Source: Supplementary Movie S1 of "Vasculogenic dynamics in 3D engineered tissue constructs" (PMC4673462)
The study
The authors seed human endothelial cells (HUVECs) together with human neonatal dermal fibroblasts (HNDFs) in a fibrin gel on a macroporous PLLA/PLGA scaffold (500,000 and 100,000 cells per scaffold), hold the scaffold on pins, and follow the cells by live confocal microscopy.

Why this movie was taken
It is part of the basic description of the two cell types in the untreated co-culture. HUVECs are red and fibroblasts green; both are fluorescent cell labels, not activity reporters. It is a single merged panel with black borders at the sides. Each frame is probably a flat projection of a confocal z-stack, taken at 1 frame per hour according to the methods. The matching figure covers days 1-3 after seeding; the exact start and end times of the movie are not given and no clock is visible in the frames shown. Many frames in the file are repeats. Scale bar 500 µm.

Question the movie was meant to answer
How do the amount, shape and arrangement of each cell type in the scaffold change, if at all, during the first days after seeding?

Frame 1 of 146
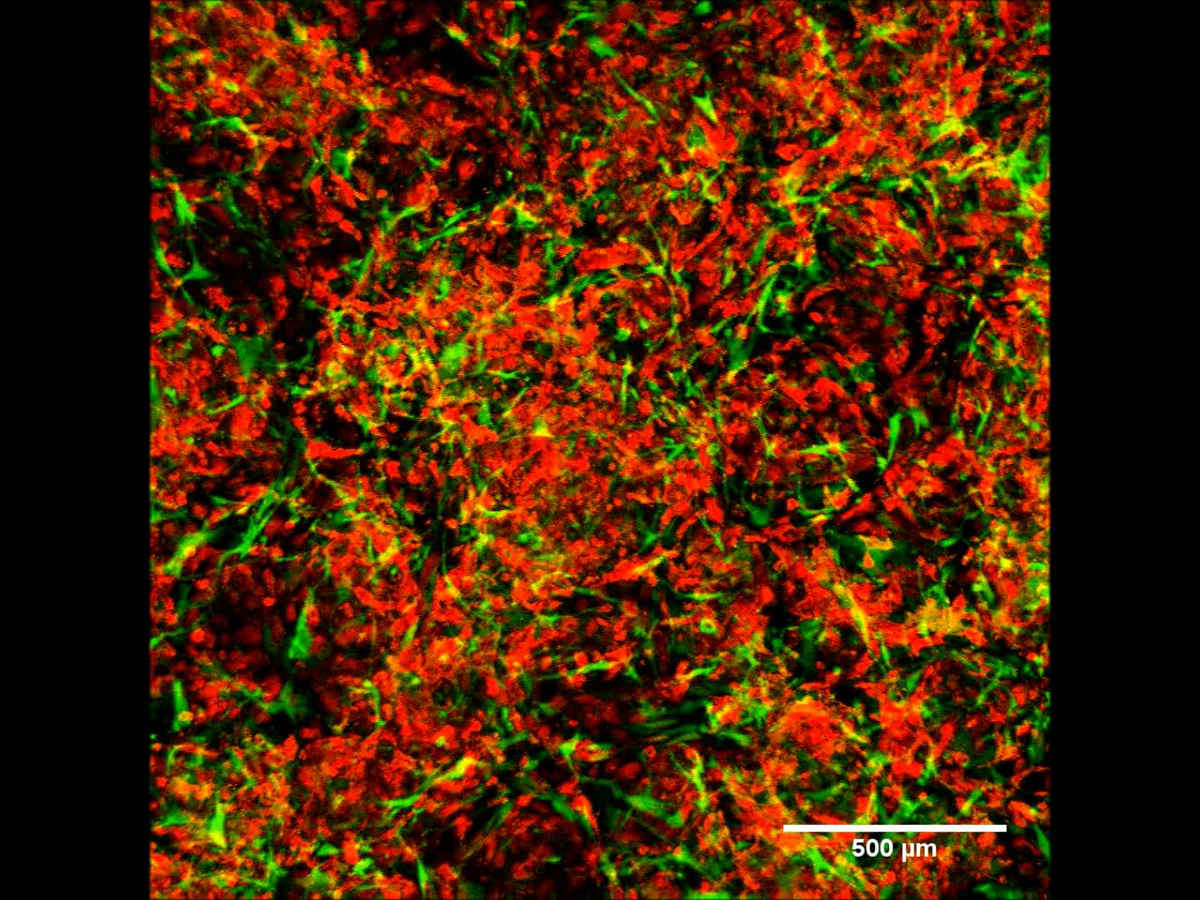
This construct pairs the two cell types needed to build a capillary bed. HUVECs, seeded five to one over fibroblasts, are the vessel-forming cells; the HNDFs are support cells. Fibrin gives both a soft matrix to grip and remodel, and the porous polymer scaffold holds the gel open. On this same kind of scaffold, HUVECs seeded with HNDFs were in clusters at day 4 and in developed networks only by day 14 (PMC4709933), so cords need not come first. In other fibrin cultures, fibroblasts support endothelial networks through secreted factors such as HGF (PMC6944695). The movie asks how far each population changes in number, shape and arrangement over the first days.

At the start, the HUVECs are abundant but not yet a network. Most are rounded or short, plump cells packed into irregular patches that run together over most of the field, with only a few elongated ones and no continuous branching cords. The fibroblasts are scarcer but further along in spreading: many are already spindle-shaped or star-shaped with long processes, so they have evidently adhered and polarised. Some cells of both types lie in arcs around darker spaces, probably following scaffold pore walls. Where the two labels overlap, the cells may be touching or simply stacked at different depths, since this is probably a projection, so it does not establish fibroblast wrapping of endothelium.

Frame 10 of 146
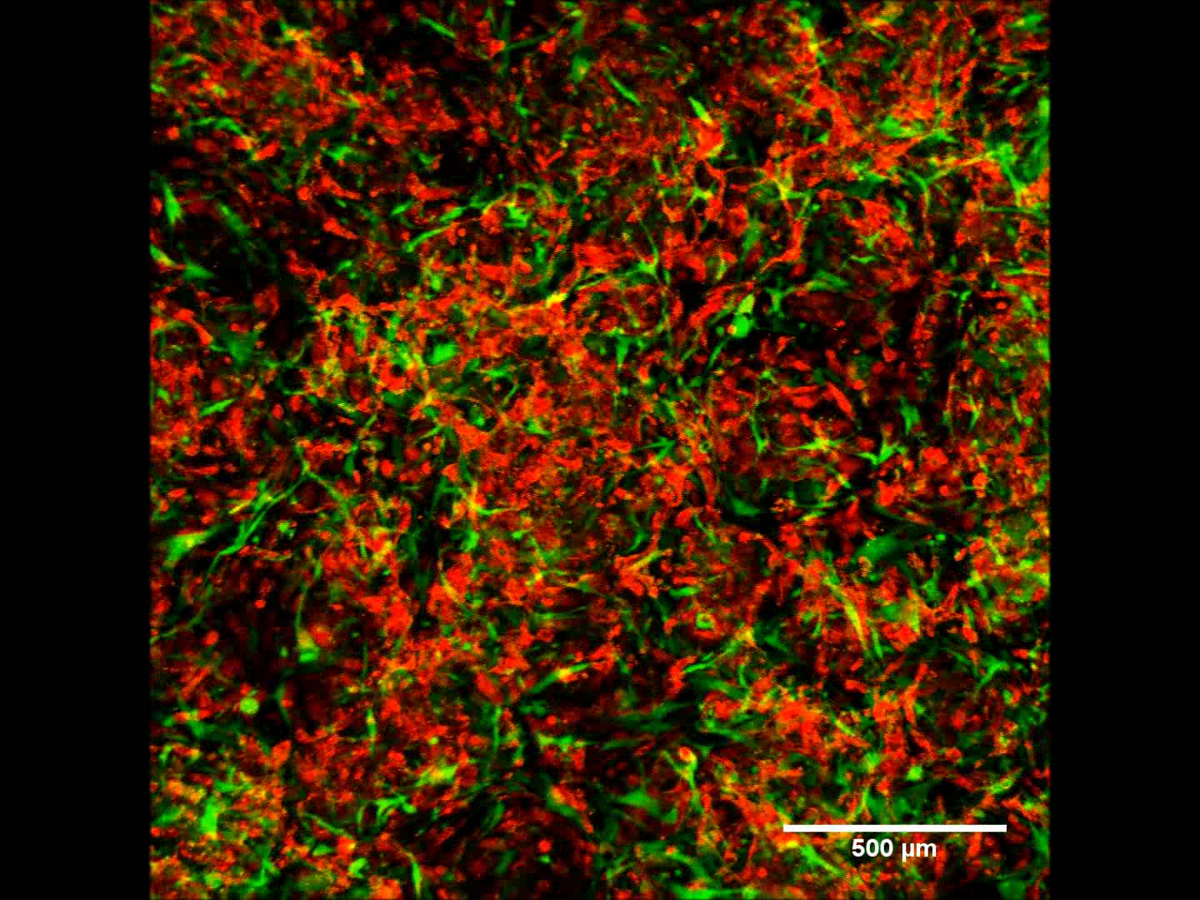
The HUVECs are still packed patches, and a turn into strands is not yet established. In the upper right, a broad mass now looks like thinner, branching chains with small gaps between them, and a similar thinning shows through the centre. But most of these gaps appear in a single step in which both labels dim and sharpen together, and the brightest HUVECs stay as thick and as joined up as before. The chains are therefore mostly ones already hidden in the mass, though some neighbours may be adhering end to end and pulling on the fibrin. The drop in HUVEC area shares the same step, so it does not establish cell loss either. Many HUVECs remain rounded or short, and lumens cannot be judged.

The fibroblasts are motile and change shape: a long spindle right of centre gives way to a compact, plump body, perhaps by retraction or rounding for division, and a curved cell nearby becomes a short, star-shaped one. The aligned group at lower left stays in place, so movement varies between cells. Fibroblast number shows no clear change.

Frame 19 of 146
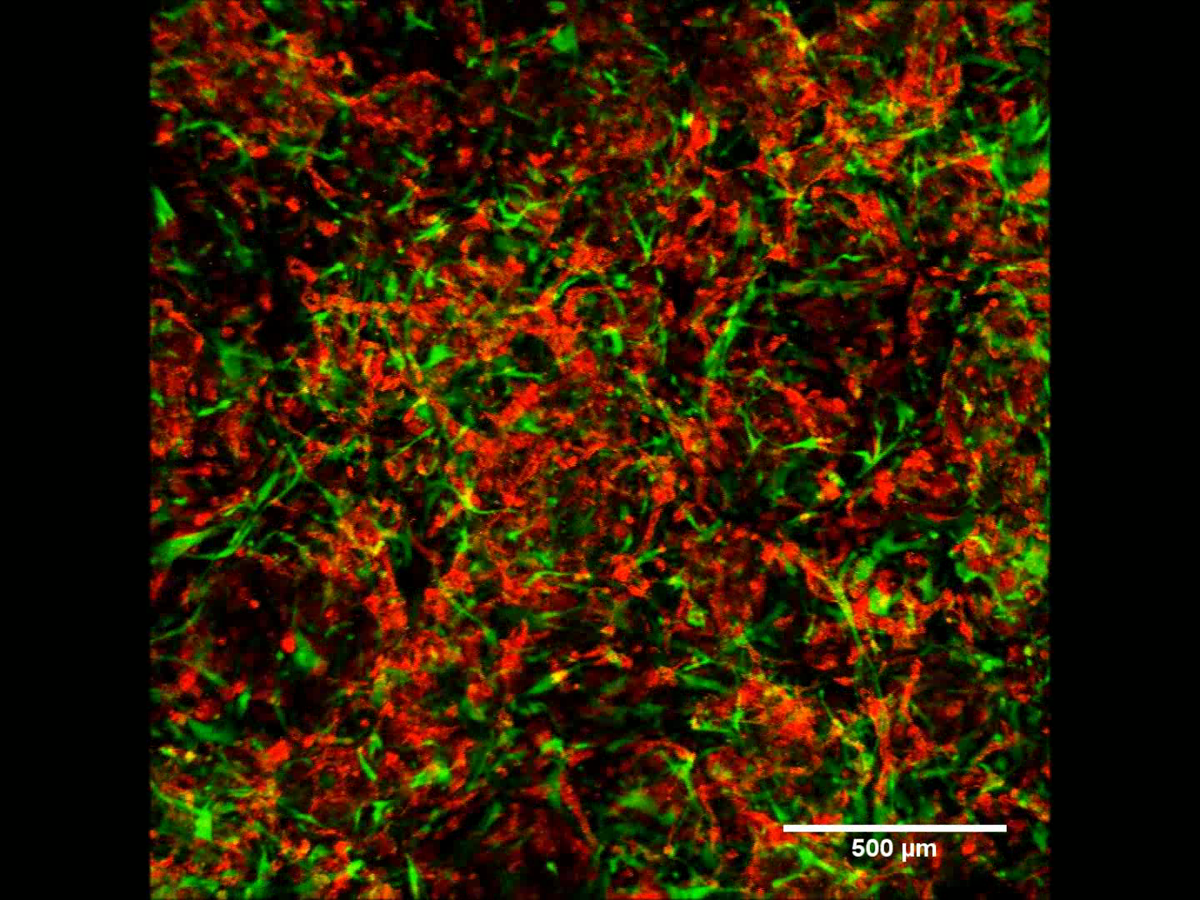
The HUVECs rework individual links without yet changing their overall texture. In the upper right, the chain of cells narrows to thin bridges, then is redrawn: part of it now borders a wider dark gap, while the branch running down from it is thinner and less continuous. At lower right and bottom centre, short HUVECs give way to longer, aligned strands. Cells are probably trying out contacts, with tension on the fibrin stabilising some and pulling others apart. Plump cells and patches remain about as thick as before across the field, so these strands are local and there is no continuous network. HUVEC signal weakens early in the interval, but the fibroblast label dims with it, so this does not show cell loss.

The plump fibroblast right of centre stretches back into a long spindle and ends up in a broad, elongated bundle. Its compaction was therefore temporary, consistent with migration or division, though daughters cannot be resolved. Star-shaped cells nearby keep their place while their processes shift. At lower right, fibroblasts lie along a HUVEC strand, perhaps guiding it or sharing the same fibrin track.

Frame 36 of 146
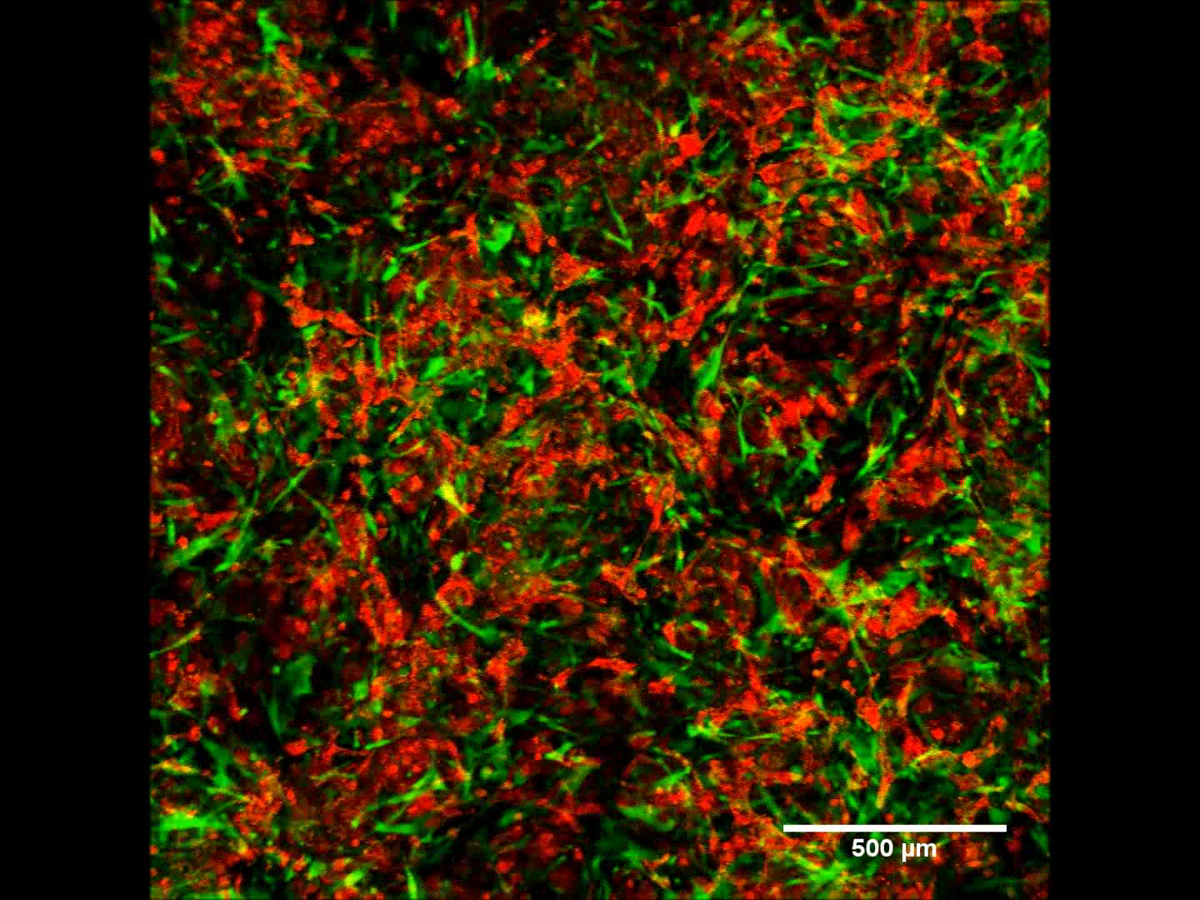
The HUVECs are still turning over their connections, so cord assembly is not a steady one-way progression. In the centre-left, a long chain of HUVECs breaks up early in the interval and leaves a short, thick segment at its outer end, while cells along one side of a nearby wedge-shaped gap hold together as a stout strand. Probably weak contacts fail under traction while better-anchored cells draw together. Elsewhere in the centre, HUVECs look more broken and granular, which could mean regression, fragmentation or movement in depth. There is still no continuous network.

The fibroblasts are moving into spaces the HUVECs leave: fine processes now cross the wedge-shaped gap, and more fibroblasts surround HUVEC patches at the upper right. Migration and spreading could explain this without division. The broad bundle right of centre narrows to a compact body with a long process, and the once-aligned lower-left group becomes shorter and less orderly, so that alignment was not fixed.

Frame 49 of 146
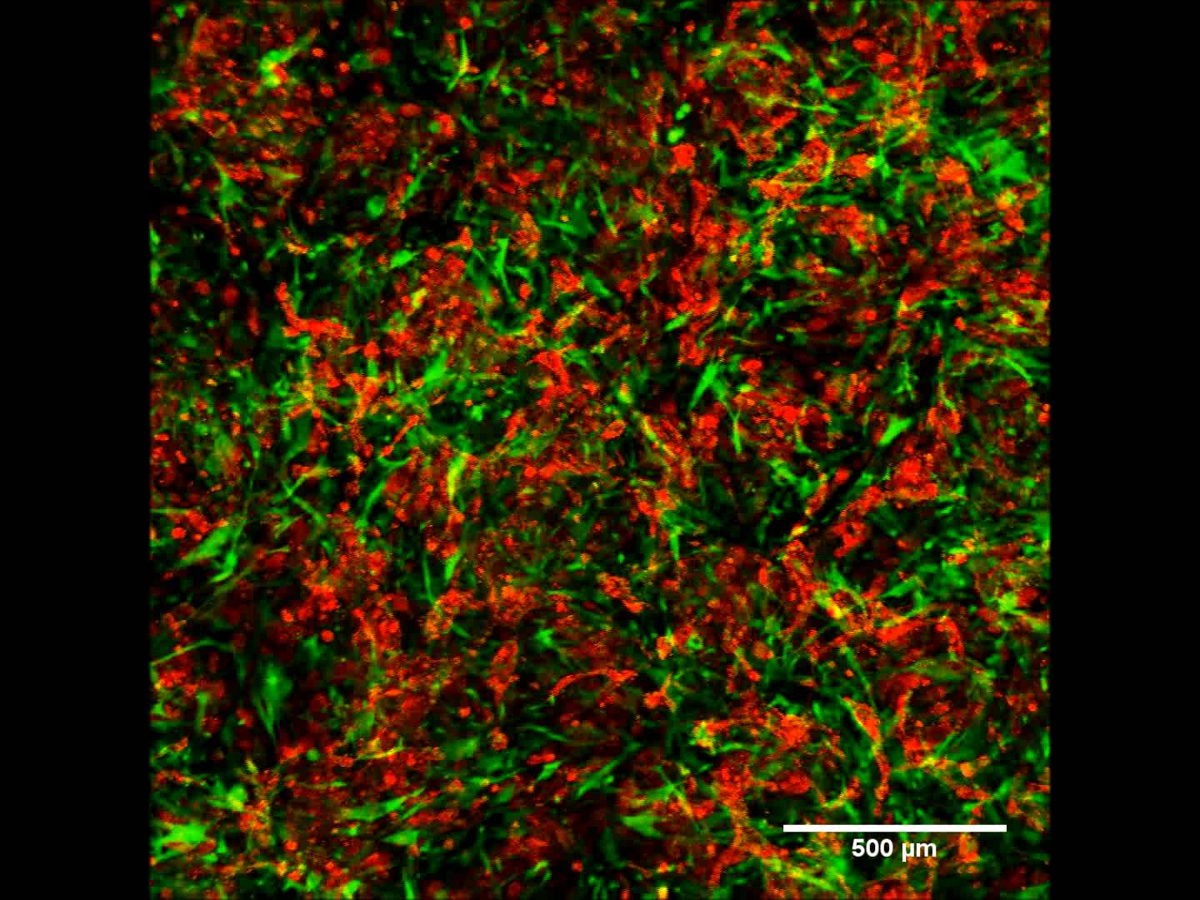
The HUVECs are condensing in some places while thinning out in others, so the endothelium is becoming more uneven rather than joining into one network. The broad patch left of centre shrinks to short, separate pieces with fibroblasts showing between them. Meanwhile, HUVECs below centre draw out into a thin, curved strand, and those at the lower right form more distinct, bent cords. The thick segment at centre-left persists, which suggests that a few well-anchored groups outlast their neighbours. Cell traction probably gathers some HUVECs while poorly connected ones regress, die or move out of depth; the granular remains fit any of these. Lumens are still not visible.

The fibroblasts keep switching shape while holding roughly the same ground. The spindle right of centre loses its long process and becomes star-shaped, and a branched cell to its right compacts into a smooth, plump body. Near the top, two compact ovals now lie side by side, possibly daughter cells, though no division is seen. Fibroblasts fill more of the central gaps, but spreading or migration could explain that without proliferation.

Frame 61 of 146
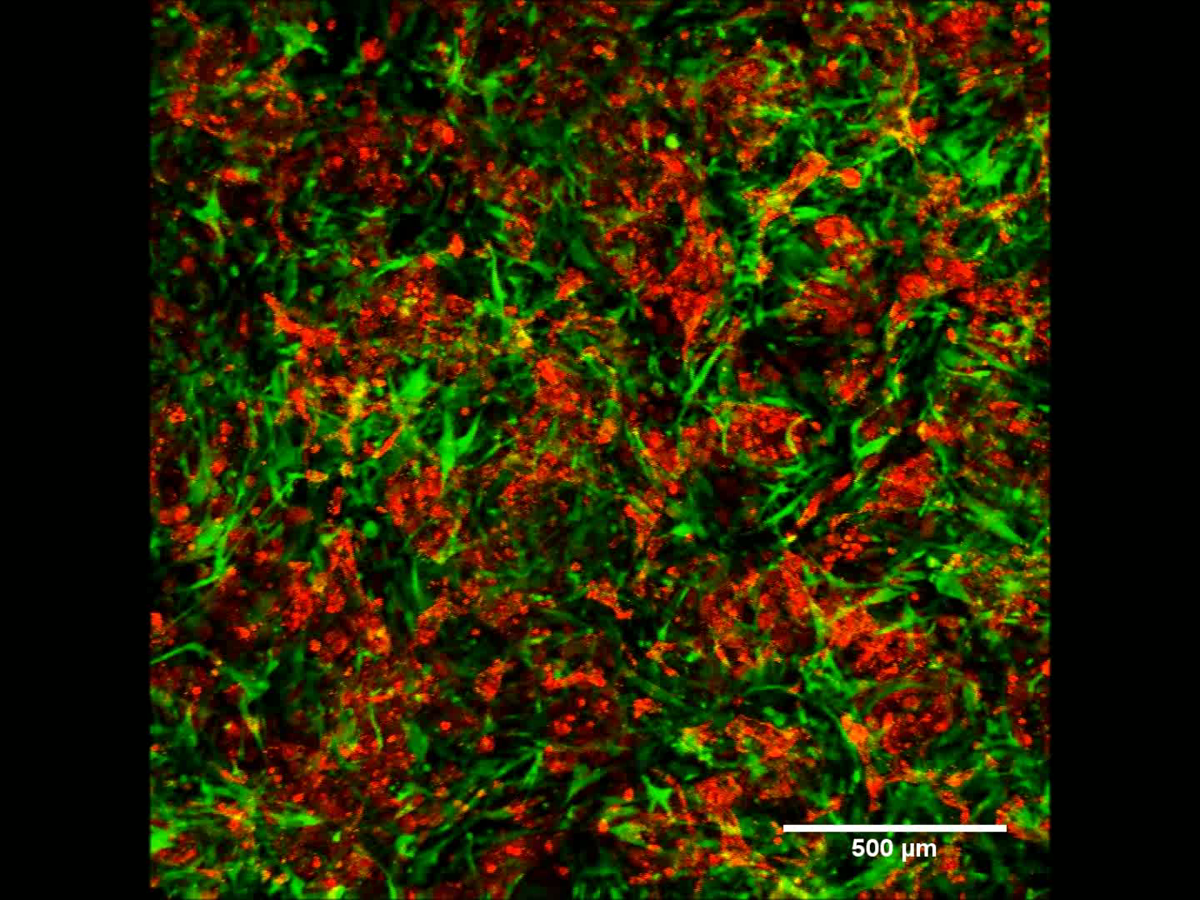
The HUVECs are now gathering more into compact islands than extending as cords. Right of centre, loosely packed cells become a rounded cluster with a sharper edge, with another below and to its right, while the patch above centre draws into a wedge with a tapered tip. The bent cords at lower right give way to broader clumps, and the thin curved strand below centre shortens. Probably cell–cell adhesion and contraction are outcompeting end-to-end extension, although scattered granules also leave room for regression or death. The thick centre-left segment persists, so anchored groups still last longest.

Fibroblasts increasingly occupy the spaces between islands, and some curve along their margins, perhaps following fibrin tensed by the clusters; contact remains unproven. The star-shaped cell right of centre stretches back into a long spindle, while the plump cell to its right elongates and then branches. Only one of the paired ovals near the top remains distinct, so the daughter-cell suggestion gains no support.

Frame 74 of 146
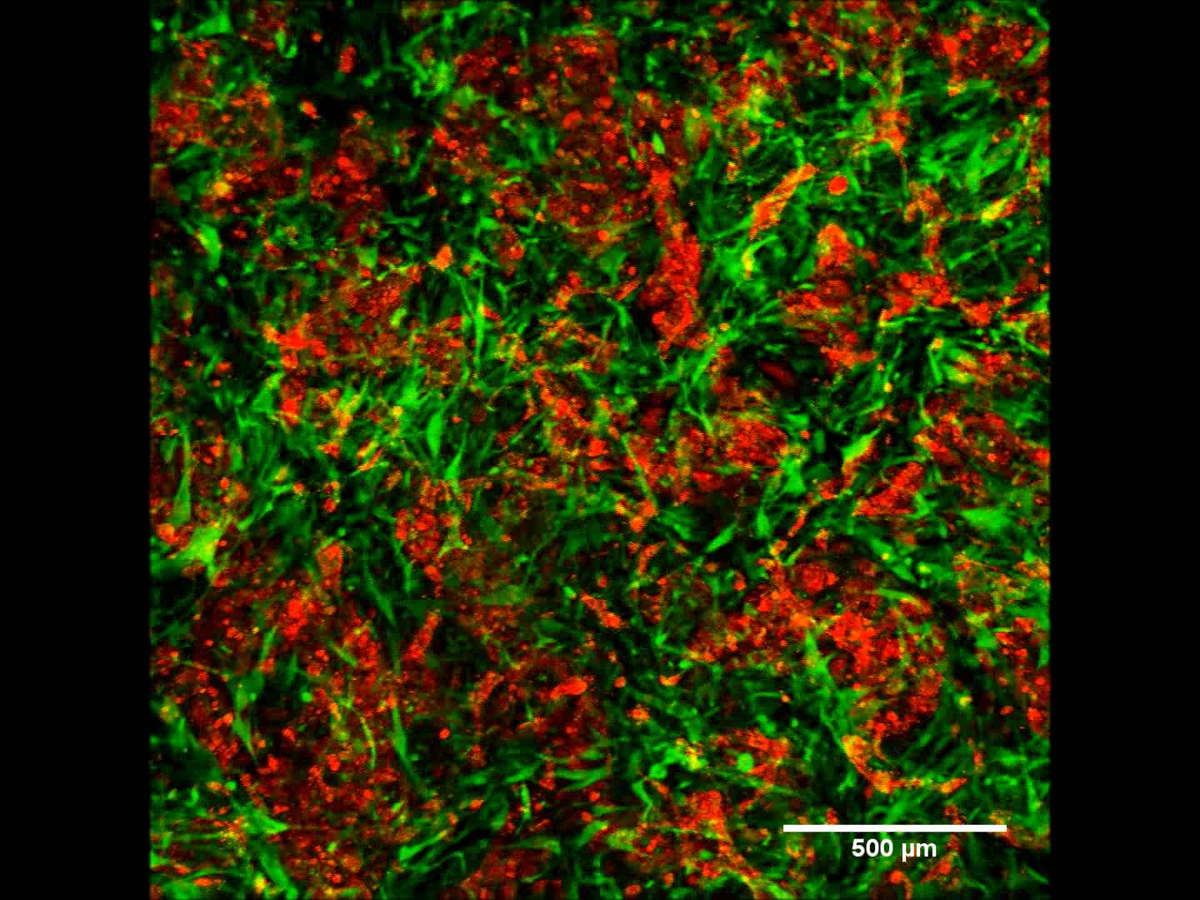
The HUVEC islands are now being remodelled into thicker, better-bounded columns, so compaction was not simply an alternative to cord formation, as I suggested earlier. The wedge above centre first rounds at its lower end, then lengthens into a stout, smooth-sided column. To its right, two clusters draw into a vertical stack that reaches toward a third island below. Cells probably slide past one another while staying adherent, as tension in the fibrin pulls the group along one axis. Links are still lost: the nearby strand at upper right sheds its thin lower tail and becomes an isolated, compact spindle. The thick centre-left segment broadens into a star-shaped patch among neighbouring HUVECs. No lumen can be seen.

Fibroblasts fill the corridors beside these columns. The long spindle right of centre becomes part of a parallel bundle, which then loosens, and the curved cell at the end of the island below it gives way to a star-shaped one. Alignment therefore remains temporary, and an increase in fibroblast number is not established.

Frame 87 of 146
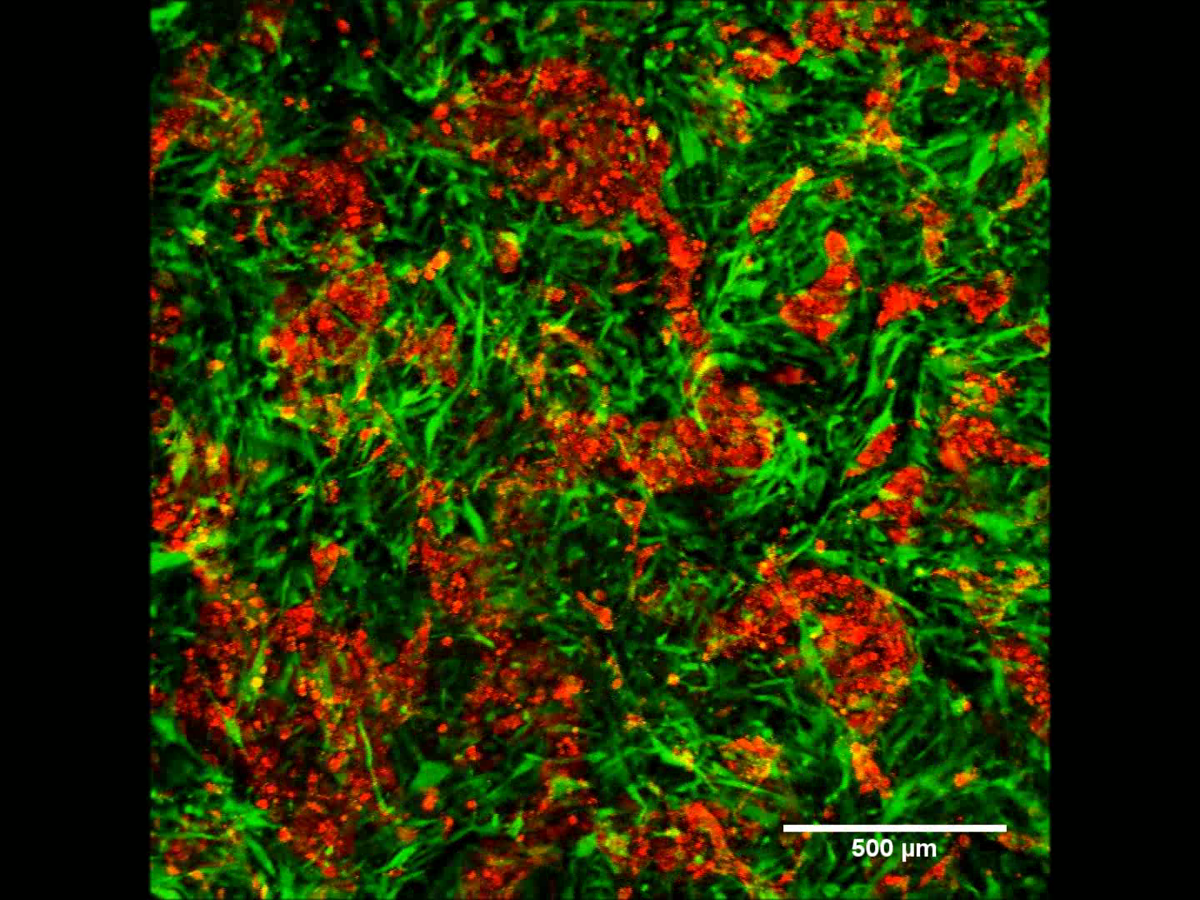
The HUVECs are consolidating into fewer, denser islands with sharper margins, the clearest sorting of the two cell types so far. The broad patch at the top rounds up, the lower-right arc becomes a smooth-edged mass while losing the side arm of its tail, and the stacked clusters right of centre fuse into one comma-shaped body. Strong cell–cell adhesion plus contraction probably drives this, with fibroblast traction on the fibrin perhaps helping. The stout column narrows into a neck running from the top island nearly to the central one. It could be an early bridge under tension, but the junction is overlain by fibroblasts and lumens remain unresolved.

Fibroblasts now form denser streams through the corridors, and some curve around the central and lower-right islands. The stream right of centre persists and extends through this interval, so local alignment can last longer than I implied. Fibroblasts cover more area, but spreading, migration and proliferation cannot be separated. HUVEC compaction likewise does not establish cell loss.

